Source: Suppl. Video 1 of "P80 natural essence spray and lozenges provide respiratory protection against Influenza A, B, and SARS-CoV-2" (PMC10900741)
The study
The authors grow primary normal human bronchial epithelial cells at an air-liquid interface for about 30 days, until they form a differentiated, pseudostratified airway epithelium with cilia and mucus. They test a longan plant extract, P80, applied to the apical surface as a spray or dissolved lozenge, in cultures exposed to respiratory viruses.

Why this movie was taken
It belongs to the preliminary tests, without virus, of how the spray affects the tissue and its mucociliary clearance. From the file order, this appears to be the control culture, sprayed with D-PBS only; a matching movie shows a culture sprayed with 1% P80, and no label in the frames confirms which one this is. Single panel, live imaging on an Operetta CLS system. Grey: brightfield view of the culture. Blue: Hoechst (nuclei). Orange: fluorescently labelled beads, whose movement is used to assess mucociliary clearance. No tracks are drawn. The file has 61 frames; frame interval, total duration and scale are not given.

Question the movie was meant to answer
Do beads on the culture move, and if so how and where, relative to the cells?

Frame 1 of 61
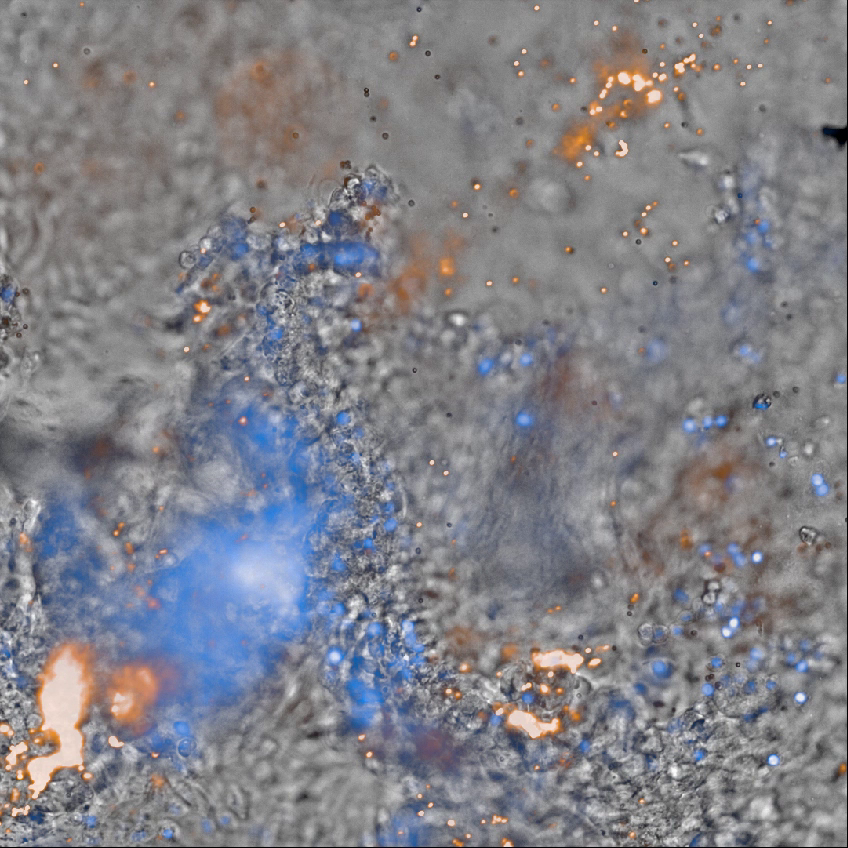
This is a human bronchial epithelium grown at an air-liquid interface, in which basal cells have given rise to mucus-secreting and ciliated cells. In a working airway, cilia beat in a thin watery layer and their tips push the overlying mucus along, carrying trapped particles with it. The beads stand in for those particles: their paths will show whether ciliary beating is turned into directed transport, and whether that transport is continuous across the culture or broken into local patches. If this is the D-PBS control, it gives the baseline for the P80 spray.

The surface is uneven. A ridge of granular, rounded material studded with Hoechst-stained nuclei, probably piled-up or shed cells, borders smoother areas where cell outlines are blurred, so the focal plane seems to cut through relief. The broad Hoechst haze beside the ridge could be a thick cell mass out of focus or DNA held in mucus. Beads lie singly over the smooth area and in dense clumps elsewhere, some beside cell debris, as expected if mucus binds them together. Some dark, bead-sized dots lack fluorescence; they may be beads that shifted between channel exposures, or other particles. Cilia are not resolved, and a single frame cannot show whether anything is moving.

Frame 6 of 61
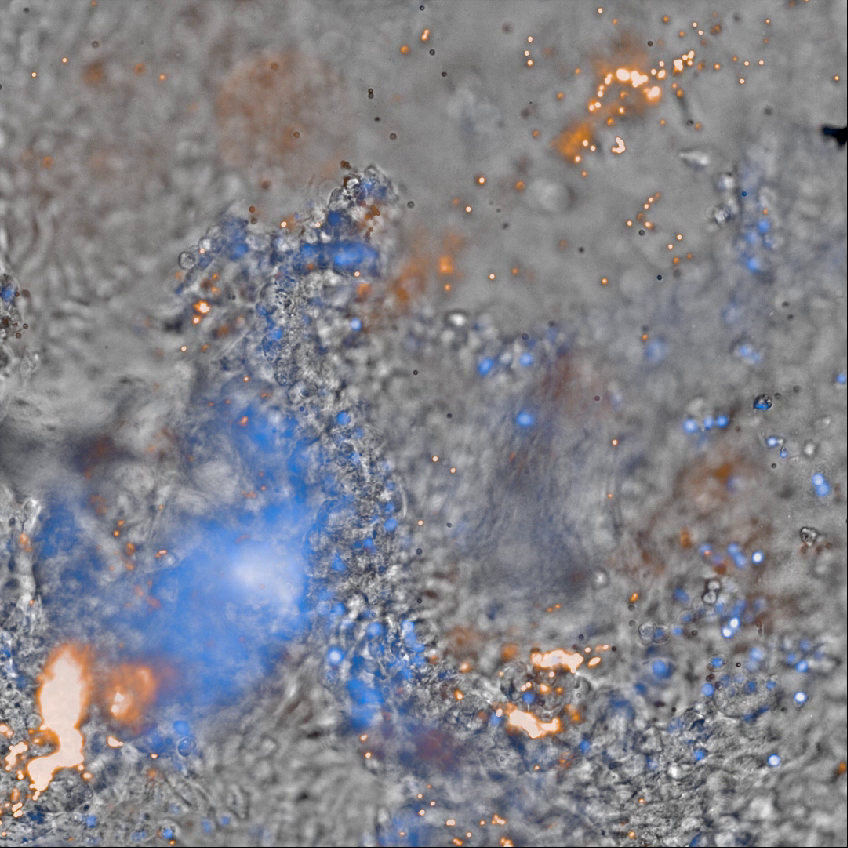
Loose particles above the epithelium are being carried in a slow, shared flow, while the tissue and the dense bead clumps stay put. Single beads over the smooth areas on both sides of the ridge tip drift a few bead widths at most. Neighbours move in similar directions and a short chain of beads keeps its spacing, so they are probably held in the same fluid or mucus rather than jittering by Brownian motion. Stage drift cannot explain this, because the ridge nuclei keep their positions.

The flow is not uniform. Beads on one side of the ridge move obliquely and farther, those on the other side move mainly away from the cell-rich region, and beads around the upper clump barely shift. Ciliary beating could drive this, with clumps anchored in thicker mucus or on cells, but convection or settling liquid remains possible. Several dark dots persist without fluorescence and some drift differently from nearby beads, so a channel offset alone is unlikely; they may be particles at another depth.

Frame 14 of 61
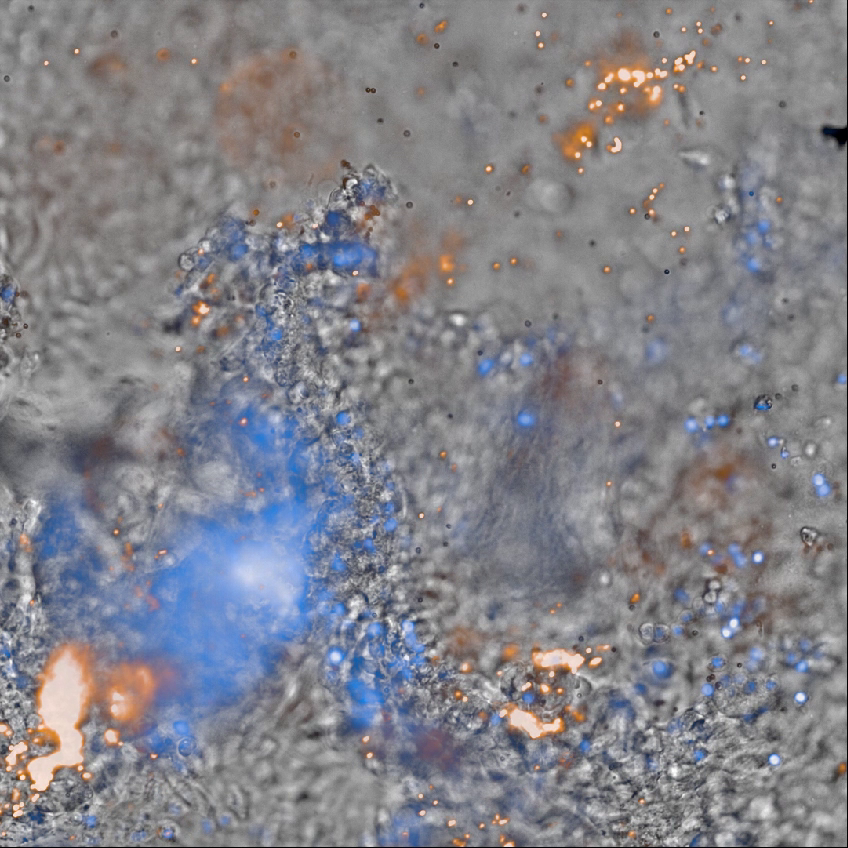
The fluid over the epithelium keeps flowing in the same directions, so this is sustained transport rather than a brief disturbance. Beads advance a little at each step, and the short chain travels almost intact, as expected if its beads share one mucus strand or slowly moving fluid layer.

Speed depends on place. Some beads beyond the ridge tip travel two to three times as far as those over the smooth area beside the ridge, while the core of the upper clump and the beads on the ridge hardly move, presumably held by mucus or cells. The upper clump is not rigid, though: a short row of beads on its flank facing the ridge draws in toward the core. A dark particle over the cells beside the ridge drifts against its bead neighbours, and a close pair of dark particles beyond the tip swings from lying across the flow to lying along it, suggesting shear or local recirculation, or layers moving differently with depth.

This patchwork could arise if ciliated patches drive flow around a raised obstacle. Convection in the apical liquid could look similar, and ciliary beating is still not resolved.

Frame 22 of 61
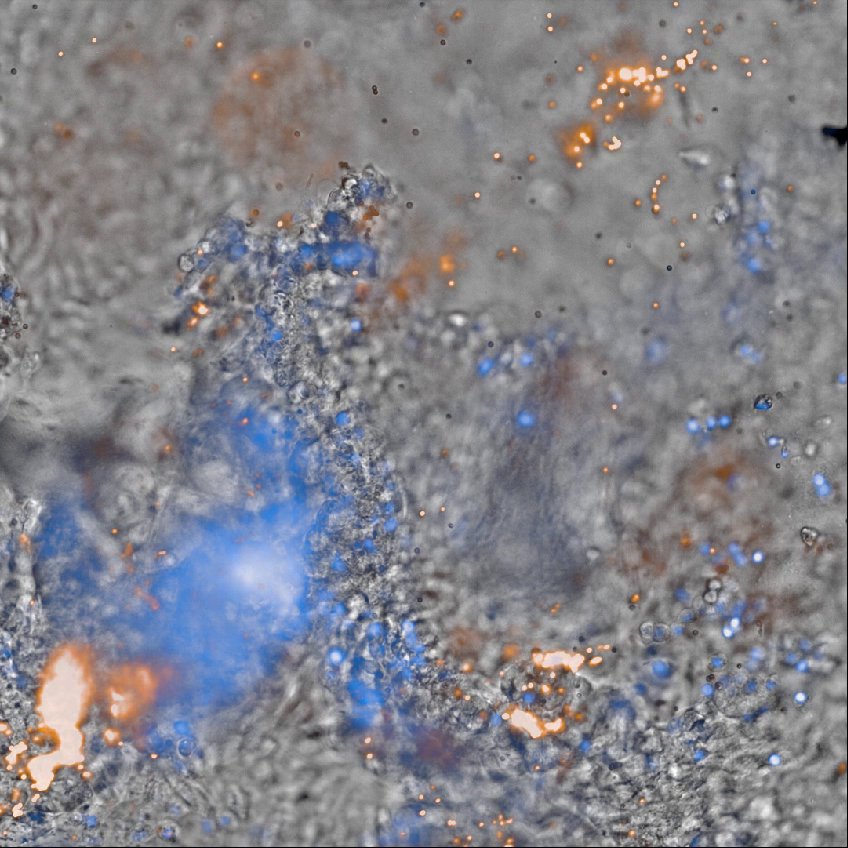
The flow above the epithelium continues steadily and now shows bending paths and gentle shear. The fastest beads, in the open area beyond the ridge tip, still move obliquely away from the ridge. Over the smooth area beside it, beads travel about half as far, and those over the neighbouring cell-rich surface head in a slightly different direction. The core of the upper clump and the beads on the ridge stay anchored, so adhesion or thick mucus probably holds them.

The bead chain, which earlier travelled almost intact, now bends into a shallow arc as its two ends advance unequally. A flexible mucus strand in uneven flow would do this, though separate beads at nearby speeds would look similar. The dark pair beyond the tip swings back to lie across the flow while barely advancing, as a loose doublet tumbling in shear near a surface could do. A dark particle over the cells beside the ridge still drifts against the nearby beads, consistent with a slow eddy or a return flow at another depth.

Cells and nuclei stay in place to within a fraction of a bead width, so the motion belongs to the apical fluid. Whether cilia drive it remains unresolved.

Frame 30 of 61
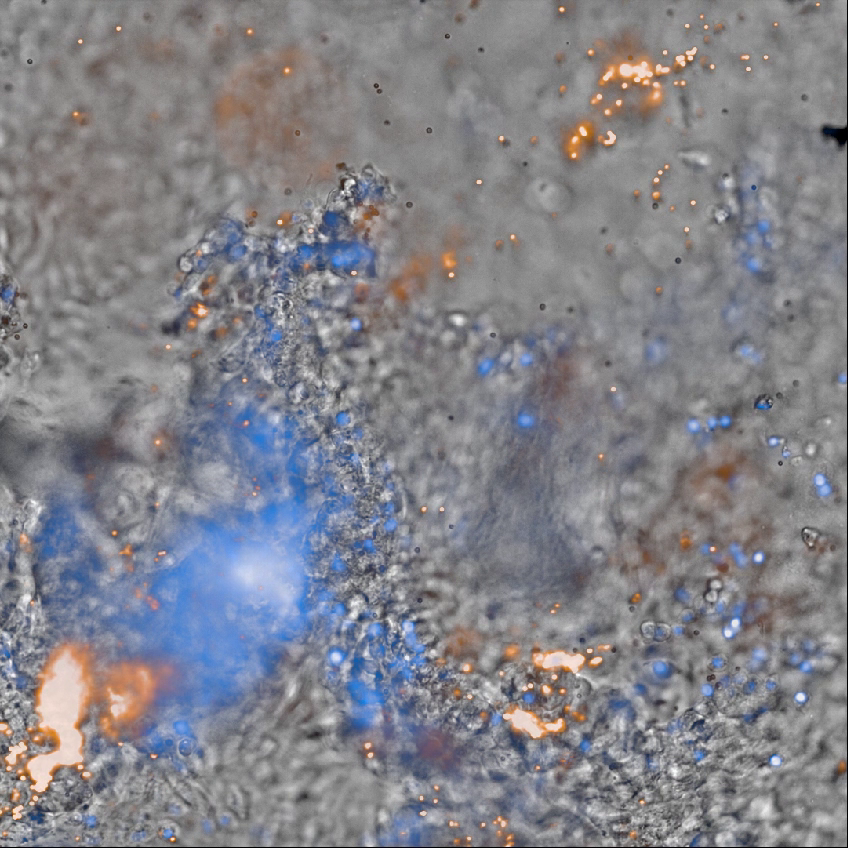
The apical flow persists, and its paths now form a fan. Beads in the open area beyond the ridge tip still travel farthest, obliquely across the front of the ridge, while those over the smooth and cell-rich areas beside it head away from the cells at about half that distance. The two streams seem to converge, as they could if separate patches of cilia fed a common flow, though liquid circulating around relief would do the same.

Two dark particles near the tip barely move while beads pass close by. They are probably stuck to the epithelium or sit in a slower layer, showing that neighbouring particles do not share one rigid mucus sheet.

The bead chain keeps moving, but its spacing is no longer constant: the trailing beads have drawn together and overlap. This weakens the idea of a taut strand and fits a slack strand, or separate beads in sheared fluid. The upper clump is gathering: bead clusters at its core close into one mass, and a curved bead group at its edge creeps toward the clump's lower lobe, against the nearby flow. Contracting or winding mucus would do this, but so could a local eddy. The lower clumps and the nuclei hold their places.

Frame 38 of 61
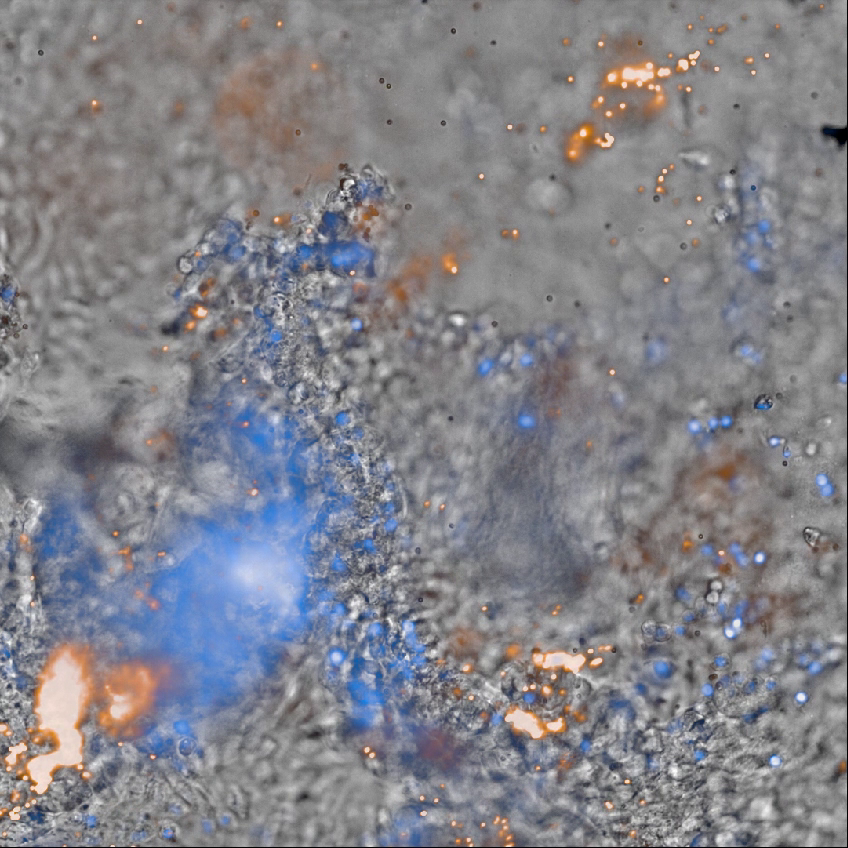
Fluid over the epithelium keeps moving, and its paths now look like one broad curved stream. Over the cell-rich surface, one bead moves obliquely back toward the ridge side and dims, so it may be changing depth. A bead farther along moves straight away from the cells, and those over the smooth area bend toward the upper clump. Beads beyond the ridge tip still travel about twice as far, nearly crosswise.

Such turning fits an eddy or flow steered by relief at least as well as separate ciliary patches feeding one stream, and convection is not excluded.

Several dark particles near the tip move little while others nearby advance, which supports attachment or slow layers close to the cells. Two beads over the smooth area draw closer as the trailing one gains, and the short chain contracts slightly, so local shear continues to rearrange neighbours. The upper clump keeps tightening: the beads along its flank have now joined the core, turning an arc into a compact bar, while the curved group at its edge comes closer to the lower lobe. The lower clumps and ridge nuclei stay in place. Transport is persistent, but it gathers the trapped beads rather than clearing them.

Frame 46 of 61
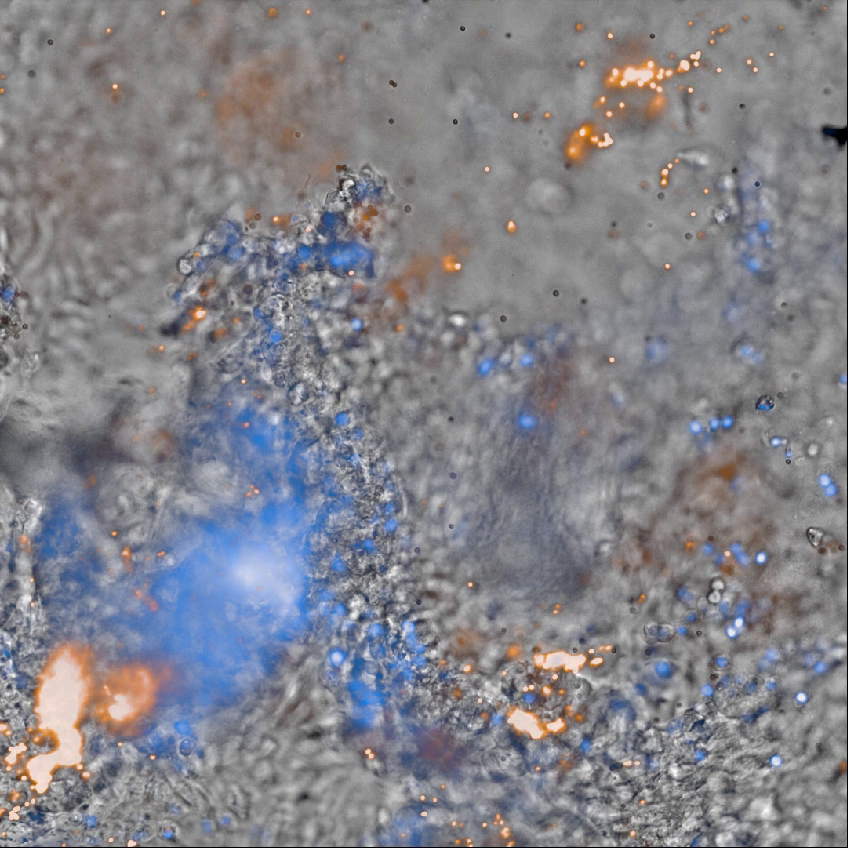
The apical fluid keeps a steady, curved flow, and the region of fast transport now includes the cell-rich surface between the ridge and the lower bead clump. One bead there moves obliquely toward the ridge and away from the clump about as far as the beads crossing beyond the ridge tip, so the open area is not the only fast zone. A dark particle that comes into view close by runs the opposite way, toward the clump, faster than any tracked bead. Opposite paths over so short a distance fit locally oriented ciliary patches or layers moving differently with depth; the dark particle may also be sinking along the relief. Faint beads over the cells nearer the smooth area move slowly away from the cells and lean toward the ridge side.

Over the smooth area, the trailing bead has caught its neighbour and the two now overlap. They may have joined in mucus or may be passing at different depths.

Lower clumps and ridge nuclei stay in place. A group of nuclei and debris at the far margin creeps outward by up to half a bead width, perhaps as loosely attached cells dragged by the flow. Ciliary beating remains unresolved.

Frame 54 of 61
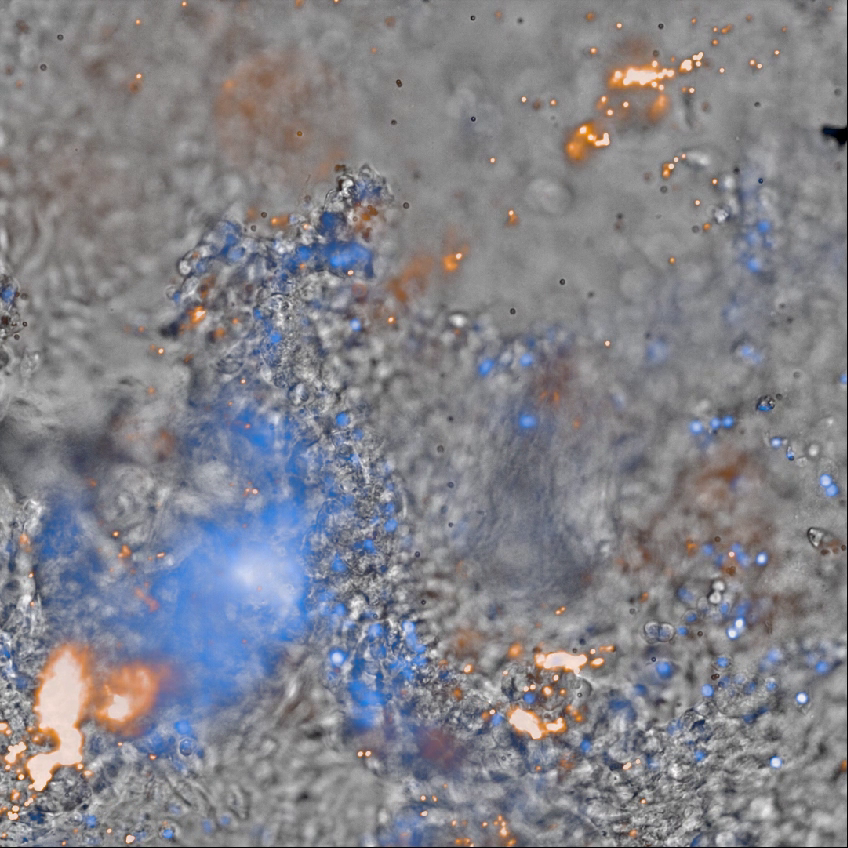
The apical fluid keeps up its curved flow with no sign of slowing, so whatever drives it is still working. Beads beyond the ridge tip again move farthest and obliquely. Those over the smooth area move away from the cells at roughly half that distance, one leaning toward the ridge while dark particles nearby lean the other way. A dark particle over the cells beside the ridge drifts backward, consistent with a return flow in another layer or a small eddy.

The two beads that met over the smooth area now travel together, which favours contact or shared mucus over passing at different depths. The short chain advances as a whole and turns further into the flow: its tail keeps up with its leading beads, so it is not tethered, and its leading bead now runs beside a pointed refractile body. The lone bead that was moving quickly over the cell-rich surface fades from view and has probably left focus.

The far-margin nuclei almost stop creeping although the stream has not slowed, which weakens my suggestion that steady flow was dragging loose cells. Dense clumps remain largely uncleared. Persistence fits ciliary driving, but does not exclude convection.

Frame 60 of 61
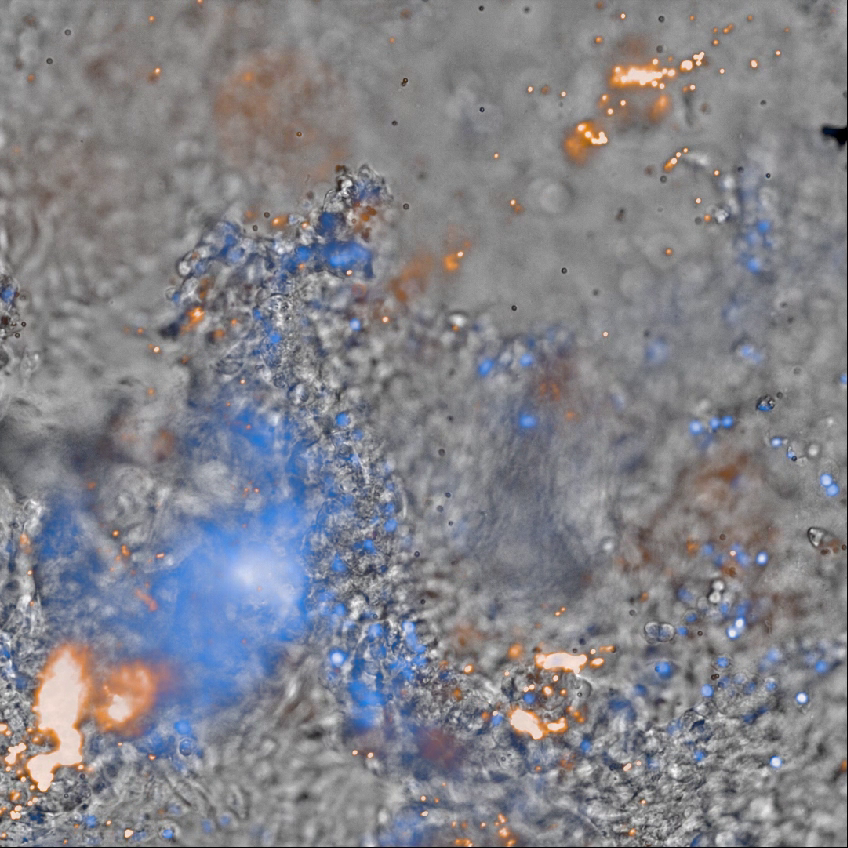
The apical fluid is still moving as the movie ends, in the same regional pattern. Beads beyond the ridge tip advance farthest, obliquely past the ridge, with one fluorescent bead there travelling about twice as far as most over the smooth area. The latter head away from the cells, bending toward the upper clump on one flank and toward the ridge on another. A bead beside the ridge creeps sideways toward it.

The pair that met over the smooth area advances together while turning from end-on to oblique, which strengthens the case for contact or shared mucus in sheared fluid. The short chain straightens, its head and tail moving about equally, as beads on one strand or in one layer would.

The lower clumps and the body of the ridge stay almost fixed. The ridge tip does not: creeping a little at each step, against the stream beyond it, it has shifted about one bead width since the start, and a dark particle beside it has moved with it. This piled-up tissue is therefore deforming slowly rather than being pushed by the stream. The culture sustains directed, patchy transport that leaves clumped beads uncleared. Cilia probably contribute, but their beating was never resolved and convection remains possible; comparison with cultures whose cilia are stopped would test this.

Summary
In a differentiated bronchial epithelium, beating cilia can propel apical fluid and mucus, which carry trapped particles. Here the fluid carries loose beads steadily from frame 1 to 60. Beads beyond the ridge tip travel farthest, obliquely across its front, the fastest at a little over half a bead width per frame. Those over the smooth area follow gently curved paths at half that speed or less. Beads over the cell-rich surface head toward the smooth area, while a few particles beside the ridge, near the lower clump and on the ridge's opposite flank move other ways. The flow therefore has local directions and speeds rather than moving as one rigid sheet.

A bead chain bends and contracts between frames 22 and 46, then straightens by frame 60, its tail keeping up with its head. Two smooth-area beads meet by frame 46 and afterward travel together, turning. Lower clumps shift by less than half a bead width, probably held by mucus or cells. The upper clump remains in place but tightens. The body of the ridge hardly moves, while its tip and far flank creep about a bead width or more against the stream. Transport persists without obvious slowing, but trapped beads are not cleared.

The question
Yes, beads move. The movie answers clearly whether and where, but only partly how. Frames 1, 14, 30, 46 and 60 show sustained, directed drift of single beads past nearly stationary tissue, fastest beyond the ridge tip and slower over much of the smooth area. Beads in dense clumps and on the ridge move little. Shared directions and steady progress argue against Brownian motion. Stage drift is excluded because nuclei beside the smooth area stay put and the tissue that does creep goes different ways. In other bronchial cultures, beads in saline follow straight or circular paths set by the orientation of ciliary beating and stay immobile where ciliated cells are lacking [PMC5799192]. The patchy, curved paths here are consistent with that, so cilia probably contribute, but their beating is not resolved and convection could produce similar paths. Without time or scale, physical velocity cannot be given. This single culture, identified by its legend as the D-PBS control, shows no P80 effect.

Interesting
First, the upper clump tightens: an arc of beads becomes a compact bar, its flank drawing in from frame 6 and its core merging between frames 22 and 38, and a curved group moves against the nearby flow to join its lower lobe by frame 60. Mucus may be contracting or winding up, though a local eddy could gather the beads. I am confident of the movement, not its cause; mucin labelling or a mucolytic would test it.

Second, a dark pair beyond the tip tumbles through about half a turn between frames 6 and 22, then opens and closes while advancing slowly, as other dark particles pass faster or barely move. They may be near-surface particles in vertical shear. Confidence is moderate; depth-resolved tracking would test this.

Third, parts of the tissue creep. The ridge tip and its far flank shift steadily by one to one and a half bead widths, opposite to the stream beyond the tip. Cells at the far margin shift outward by a similar amount, some mostly between frames 30 and 46, although the stream keeps its pace. Passive drag by that stream does not easily explain either. Piled-up or loosely attached cells may be relaxing, contracting or shifting after the liquid was added. I am confident of the movement but not its cause; membrane and viability labels, with imaging after gentle washing, would help.

